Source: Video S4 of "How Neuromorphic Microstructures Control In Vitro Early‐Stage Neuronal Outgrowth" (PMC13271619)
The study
The authors print arrays of micrometre-sized pillars shaped like dendritic spines (thin, stubby or mushroom) at three densities by two-photon polymerization, coat them with poly-L-lysine, and test how shape and spacing affect young neurons in culture.

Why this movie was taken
It is one of nine live recordings, one per shape and density; this one is listed as thin pillars (head and neck of equal diameter) at medium density (0.11 per µm²). The cells are primary cortical neurons from 9-day chicken embryos, unlabelled, filmed in brightfield at 37°C during the first 24 h after seeding. Single grey panel, 73 frames; no clock or scale bar, and the frame interval is not stated. The paper describes arrays as regularly spaced pillars and uses flat substrate as control.

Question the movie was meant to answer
How do neurons and their neurites behave over the first day in culture on and around the pillar array?

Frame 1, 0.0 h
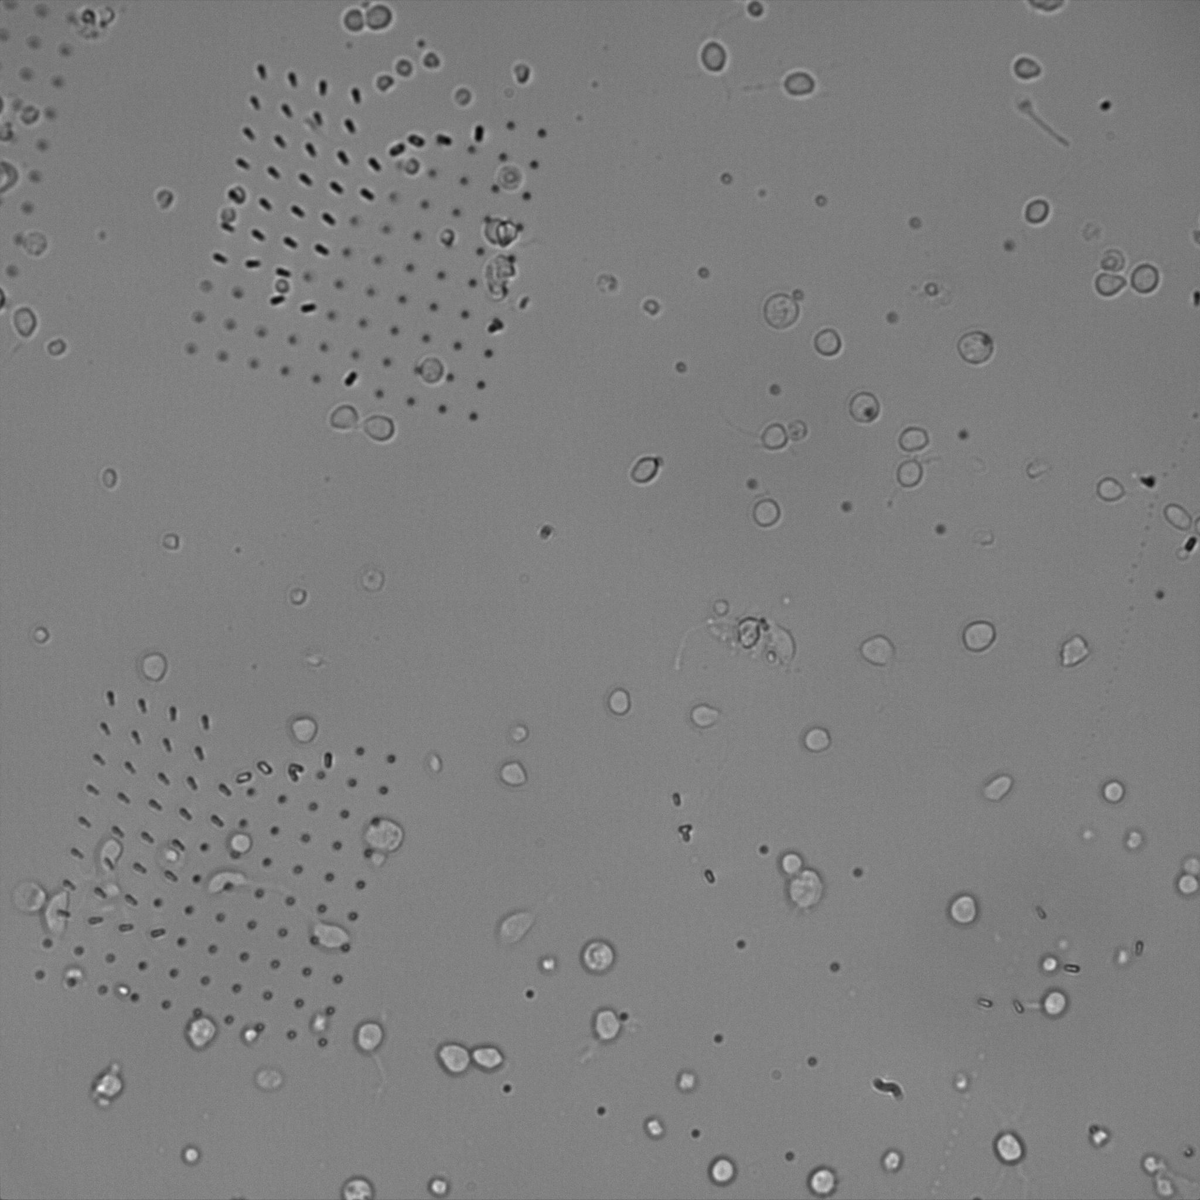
Chick cortical neurons, stripped of their processes during dissociation, are starting to rebuild their shape on a substrate of printed pillars. Poly-L-lysine holds the negatively charged cell surface to the substrate. In cultured neurons generally, actin then pushes out filopodia and lamellipodia, microtubules enter some of these to make neurites, and a growth cone at each tip pulls against its attachments. Pillars add curved, raised surfaces that a soma or growth cone might grip, follow or avoid, and the movie tests this over the first day.

Most cells are still round and isolated, so they have attached or settled but not polarized. Outgrowth has begun unevenly: several somata on the open substrate carry one or two fine processes, one near the lower edge has thin projections radiating around it, and an elongated cell in the lower array trails a process between pillars. Small, shrunken or granular bodies are probably debris or dying cells.

Two dense pillar patches sit beside a much sparser, regular grid, so neurons meet different spacings. Many pillars in the patches appear as short rods rather than dots, probably tilted or fallen, so those neurons may face altered topography. Focus differs across the field, so soma brightness is no guide to health.

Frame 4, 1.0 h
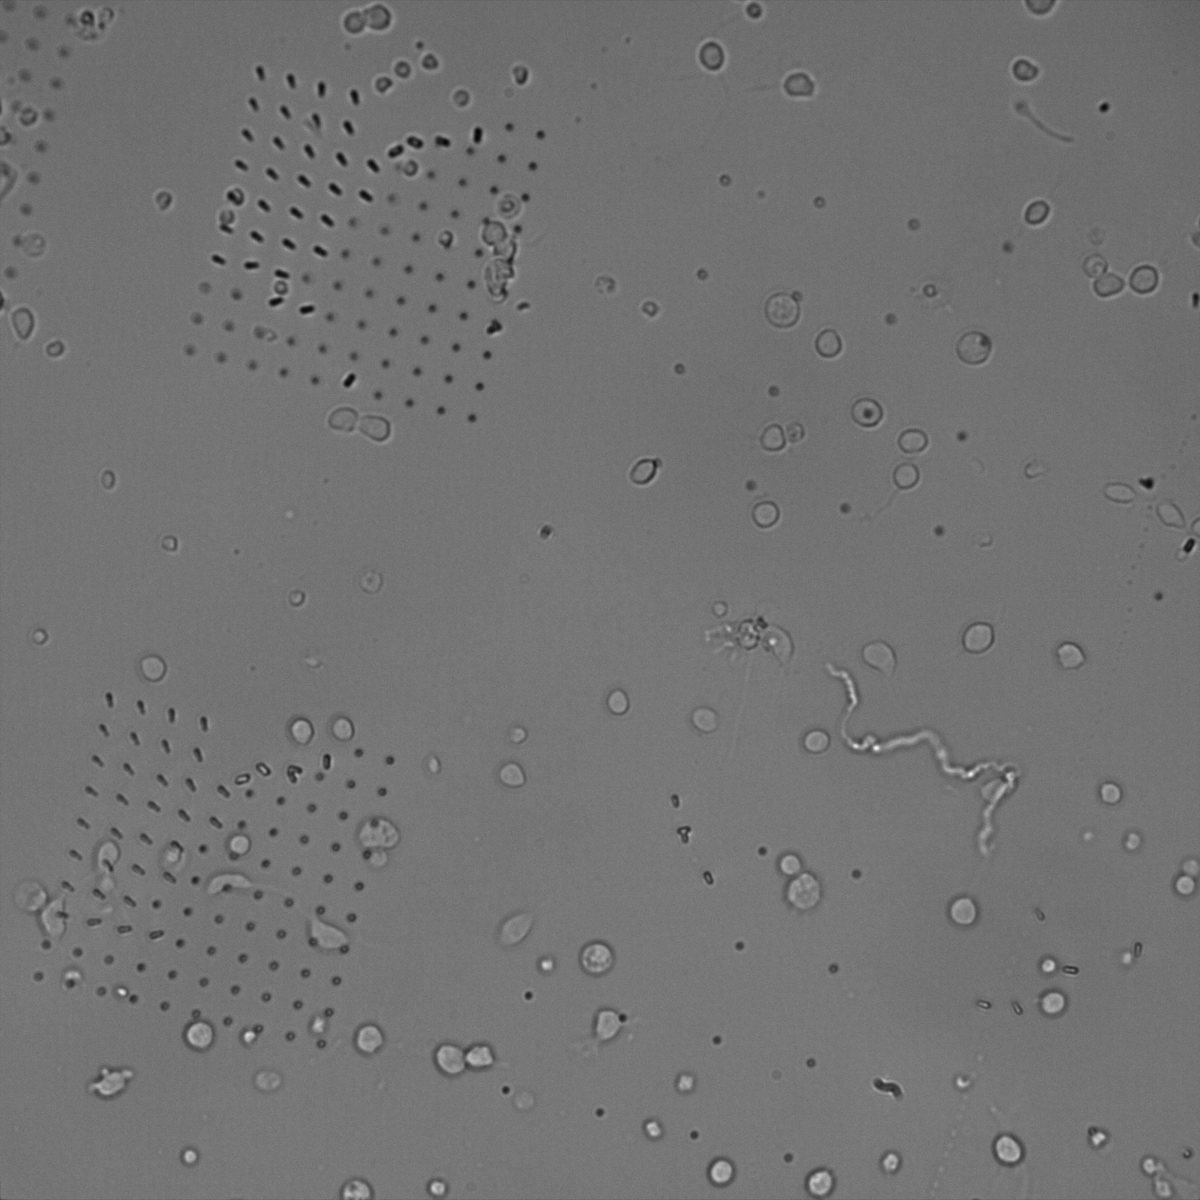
The neurons are exploring, and a few begin to polarize. The central cluster withdraws its curved neurite and by 0.7 h has a straight one on another side, over three soma diameters long. It appears within one 20-minute step, so the old neurite may have swung to a new hold instead of growing afresh. On open substrate, an oval neuron turns triangular with fine processes, and the neuron above it grows a short tail.

On the sparse grid, one neuron's short process lengthens and bends until its tip lies near a pillar. That could be contact guidance, or chance, since a single encounter can't separate them. A cell just below the lower patch loses its trailing process. Such retraction is common in young neurons, where weakly anchored neurites are withdrawn by actomyosin tension, although thin processes can also slip out of focus. Within the lower patch, a soma draws into a triangle pointing at its elongated neighbour's process, suggesting traction or contact.

Adhesion is still incomplete. A round cell leaves the upper patch, and probably the same one reaches the top of the lower patch, moving in jumps more like drift than crawling. The thick, winding strand moves bodily across the field, so it is probably a loose fibre, not a neurite.

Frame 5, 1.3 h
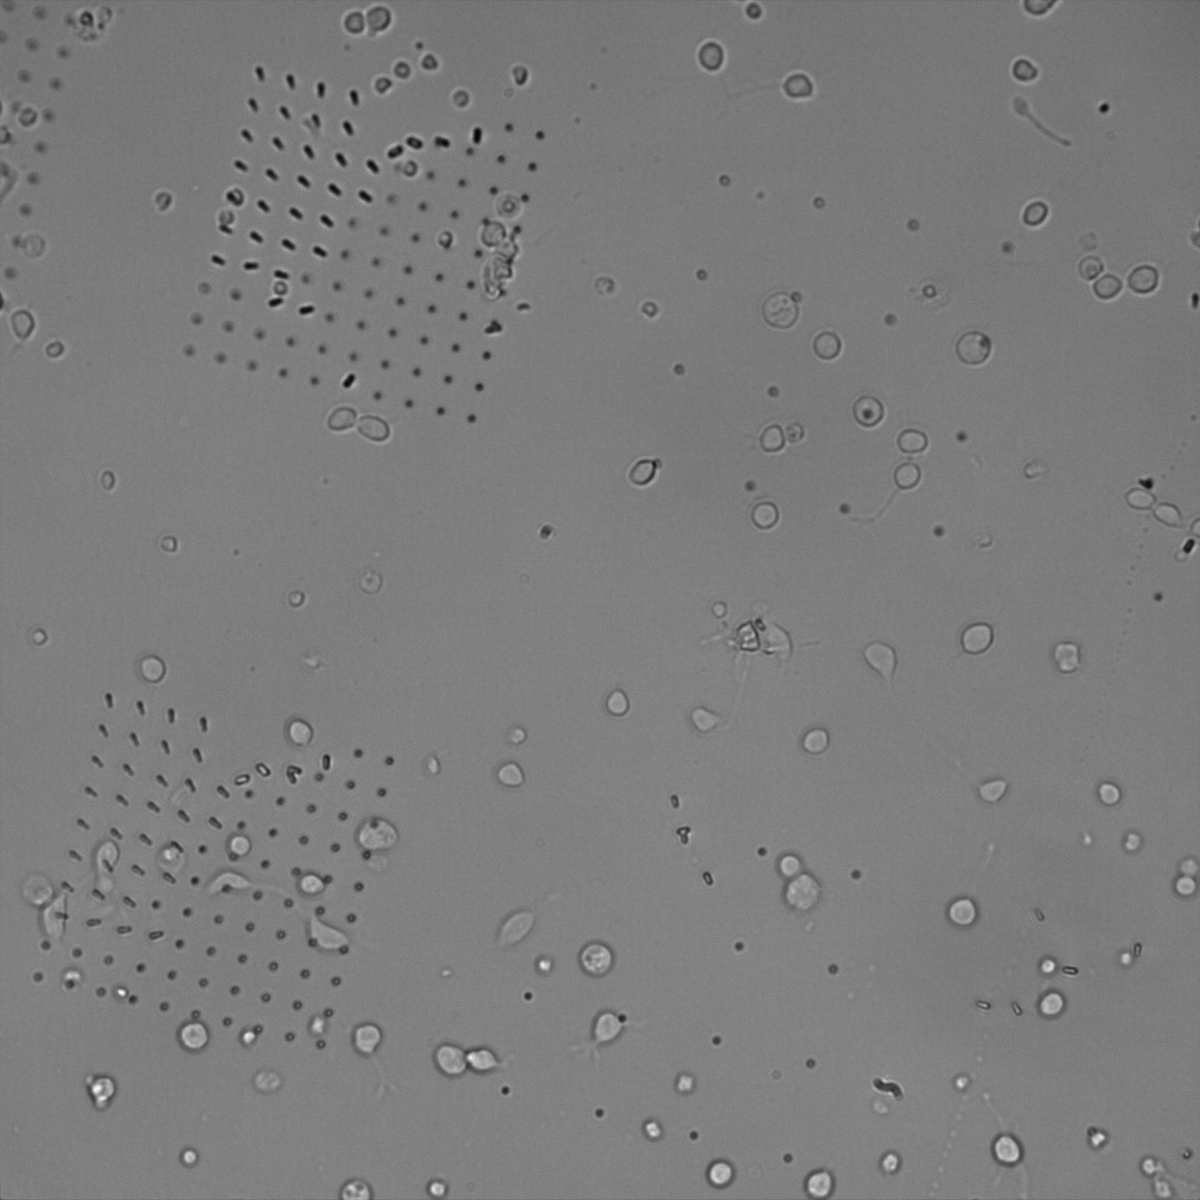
The balance has tipped toward outgrowth, and the first neuron-to-neuron links are forming on open substrate. The teardrop neuron's tail and a fine process from the triangular neuron below it now nearly span the gap between them, several soma diameters wide. The triangular cell's lower process, with a bright swelling that is probably a growth cone, points at the round soma beneath. Actin protrusion followed by microtubule entry would be the usual route to such processes. Since these neurons lie off the dense patches, polarization here does not need dense topography.

Just below the lower patch, a smooth soma again has a process, with a forked tip that is probably a growth cone, so its earlier loss was reversible. Another soma draws into a teardrop pointing at the long neurite from the central cluster, consistent with contact and traction, though the meeting could be chance. On the sparse grid, the neurite tip stays beside its pillar, weakly favouring adhesion there.

A round cell vanishes from the top of the lower patch and one appears inside it, probably the same cell drifting. The winding strand has left entirely, supporting its reading as a loose fibre.

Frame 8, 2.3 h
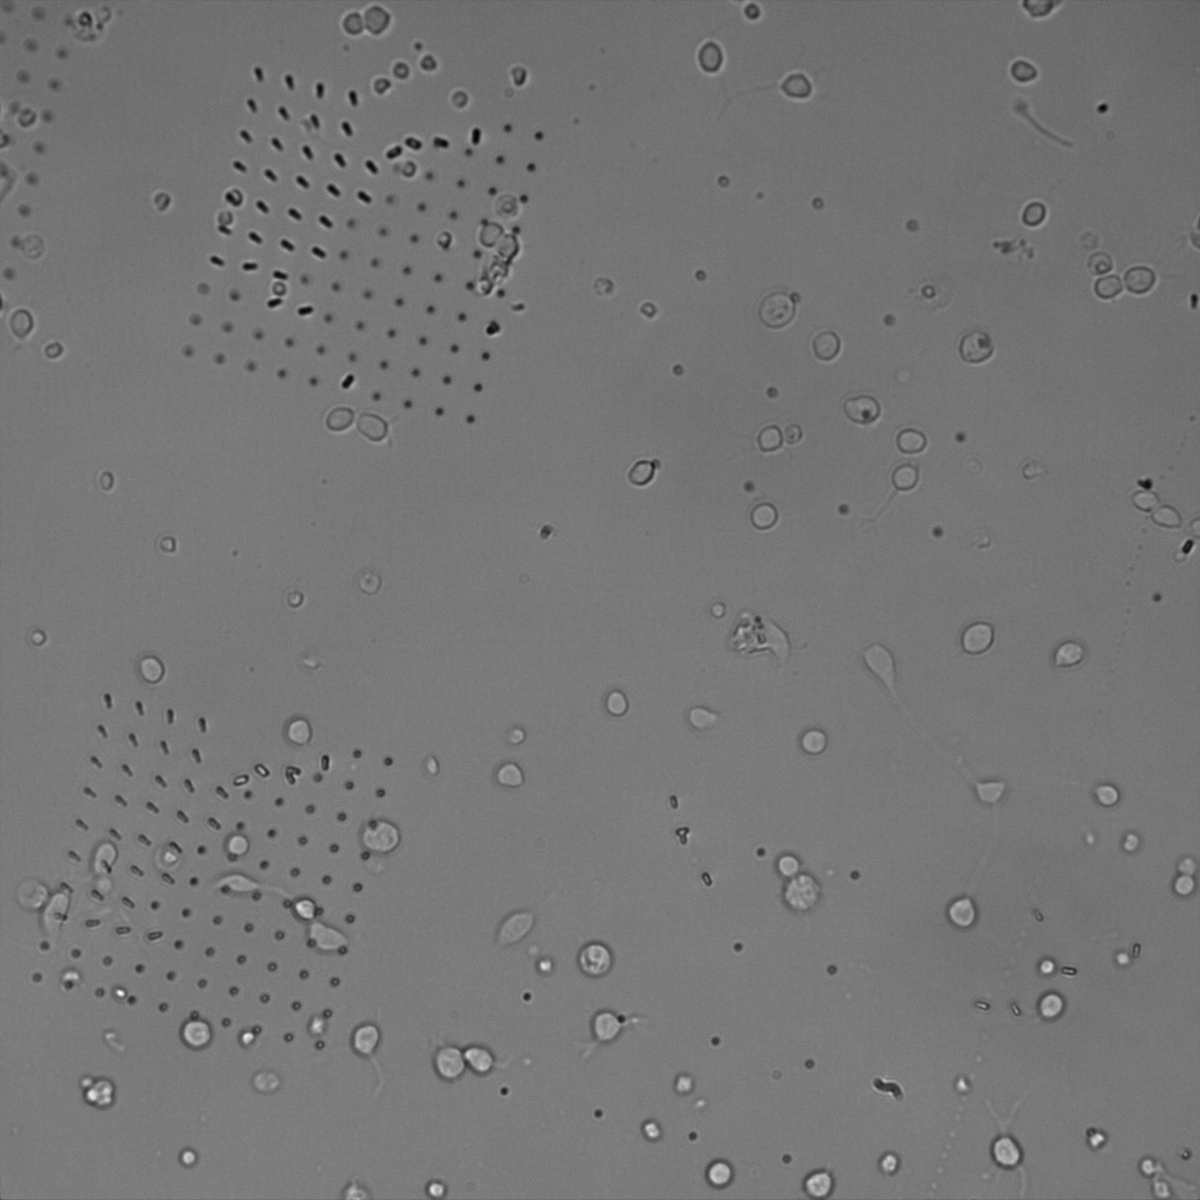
Neurons are now meeting one another as well as sprouting. On open substrate, the teardrop neuron extends its tail until it lines up with a process from the triangular neuron below it, and that cell's lower process seems to join one from the round soma beneath. The result looks like a three-cell chain, though brightfield can't show whether the membranes adhere, and synapses would be far too early.

In the lower patch, a round cell shifts steadily, then more slowly, until it lodges between the long neuron's process and its triangular neighbour. Traction by a bound neurite could do this, as could the cell's own migration.

Elsewhere, the central cluster withdraws its radiating neurites, and the soma that pointed at its long neurite rounds toward another side. That fits a lost tether. The bottom neuron now spreads two upper processes, so outgrowth remains multipolar.

On the sparse grid, the neurite tip swings away from its pillar as the process straightens, weakening my earlier suggestion of adhesion there.

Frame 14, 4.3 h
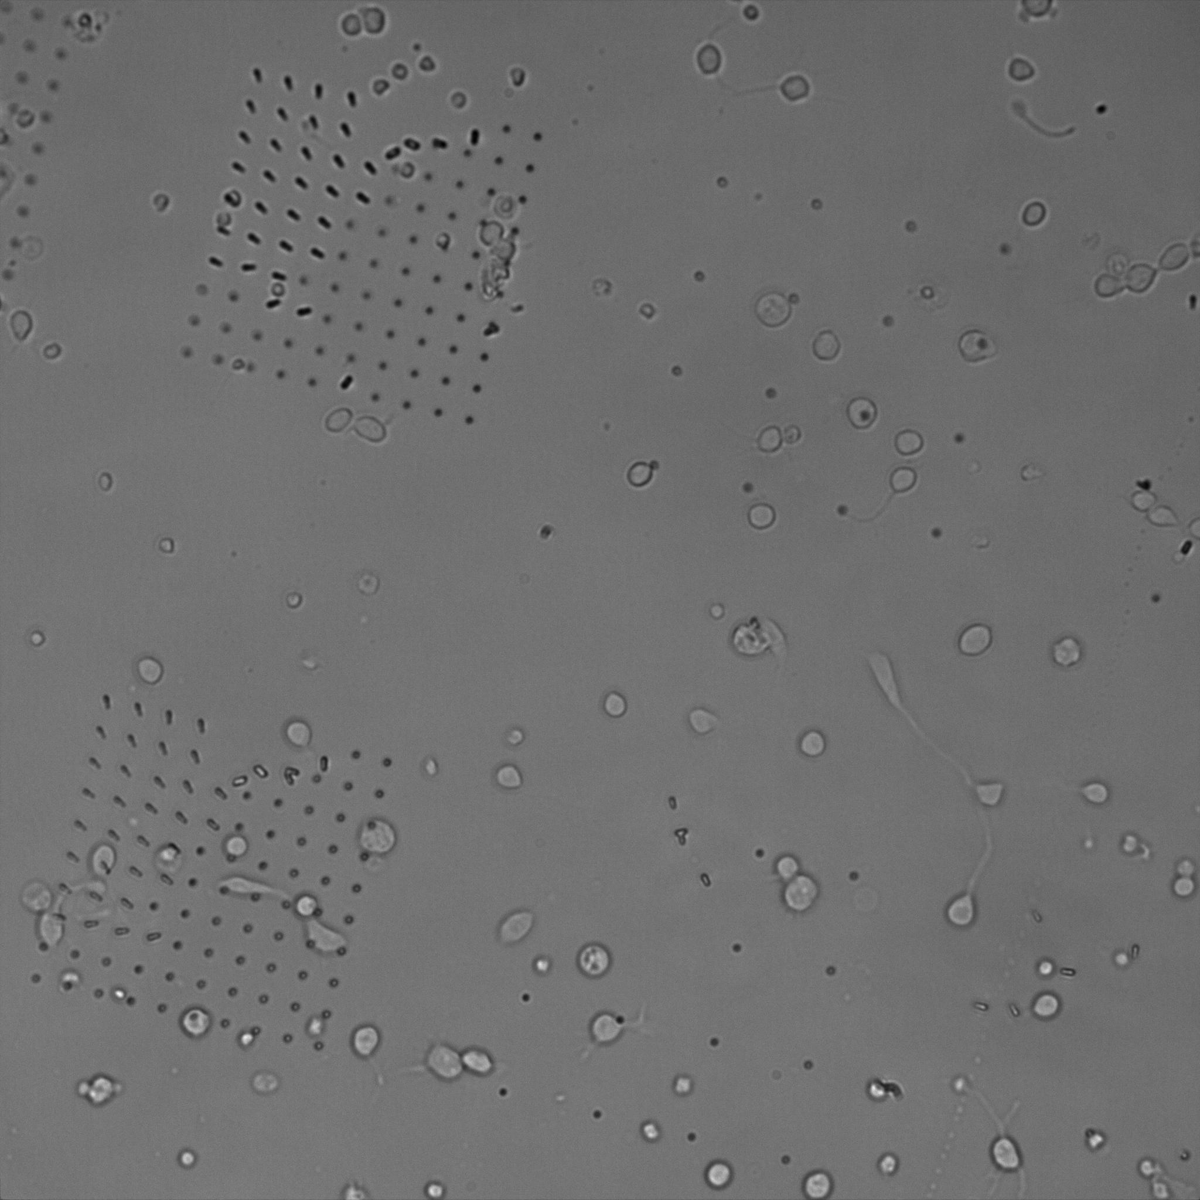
The neurons are now strengthening a few connections while exploring elsewhere. In the open-substrate chain, the upper neuron narrows as its process to the triangular cell thickens, and the lowest soma draws into a teardrop pointing up its own thickened link. A fourth neuron to the side shifts toward the triangular cell and becomes pointed. Processes that persist and pull somata into line suggest adhesive contacts under actomyosin tension, probably with microtubules and cytoplasm filling the links, which strengthens the case for a real chain.

On the sparse grid, the neurite that had swung away now curves back to end at its pillar, so my reading that adhesion was weakened looks premature. Repeated contact makes attraction or capture more plausible, but one neuron cannot establish it. The bottom neuron also favours one upper process, which lengthens to a small body while its sister lags.

In the lower patch, a cell at its edge sends a process in among the pillars, so dense topography does not block entry. Many round cells remain unpolarized.

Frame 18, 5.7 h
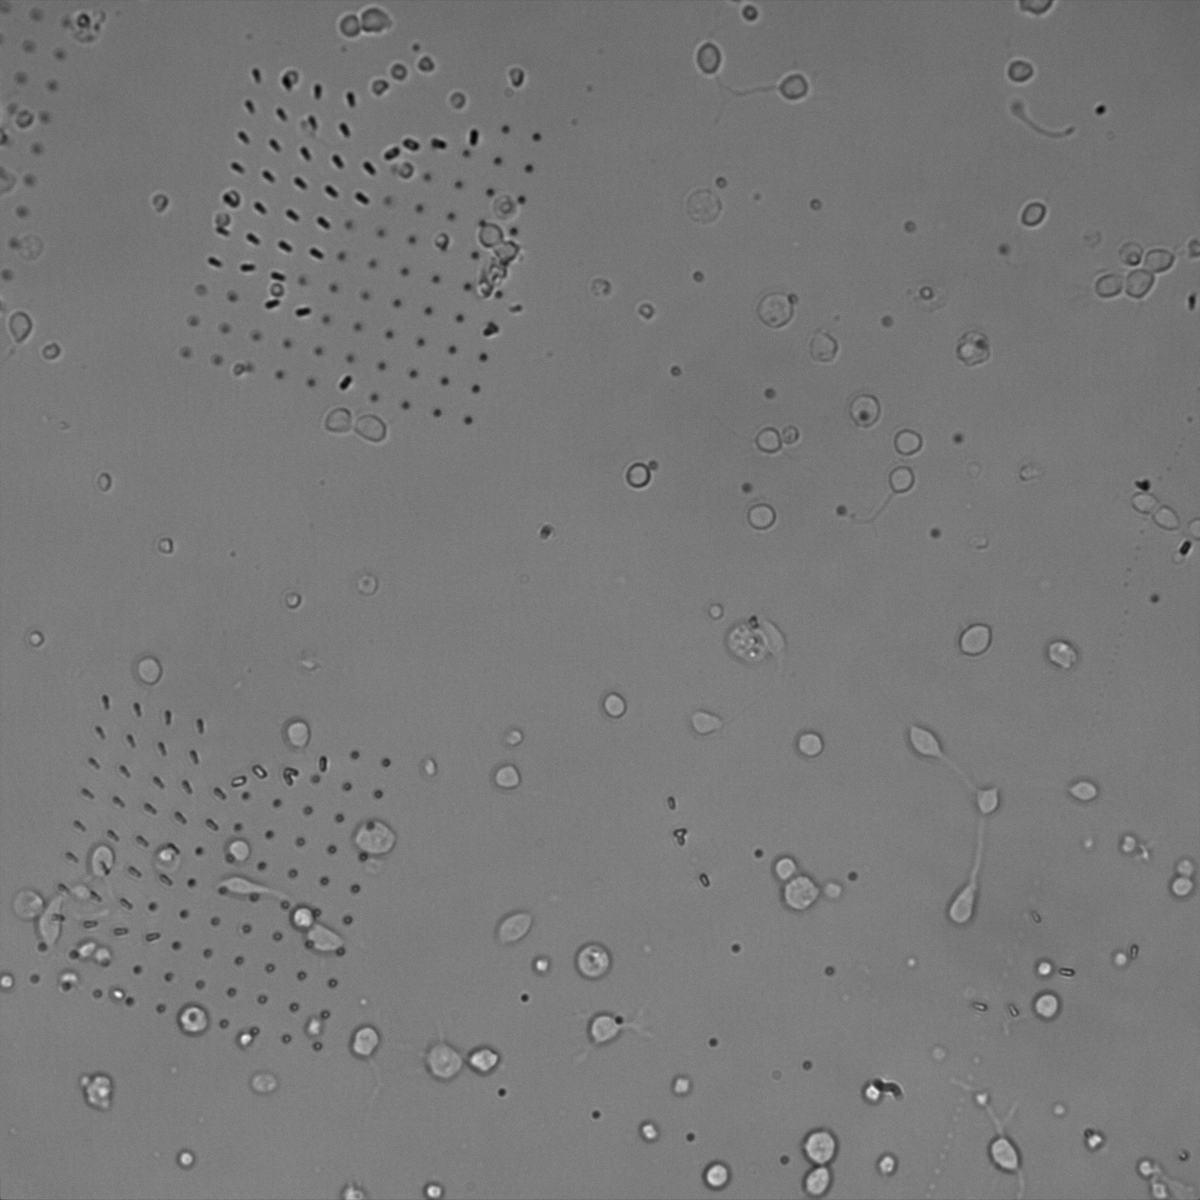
The neurons are now generating enough tension to move whole cell bodies. In the open-substrate chain, the upper soma roughly halves its distance to the triangular cell and loses its trailing tip. Most of the movement comes in one burst after 5.0 h, while the triangular cell barely moves. That fits slow loading, then sudden release of rear adhesion, with actomyosin shortening the link or pulling the soma along it. The lowest neuron stretches into a spindle on a straighter link, so the link probably bears load.

Near the large granular cell, a pointed neuron extends a fine process. On the sparse grid, the neurite stays by its pillar but becomes kinked, with a small spur at the bend, suggesting an anchored end and perhaps early branching.

Beside the sparse grid, a row of somata packs into a compact group, probably through cell–cell adhesion. Nearby, another cell makes and resorbs blebs, as cells do when membrane detaches from the actin cortex; stress or early death is possible. Fresh round cells also settle, so the population is not synchronous.

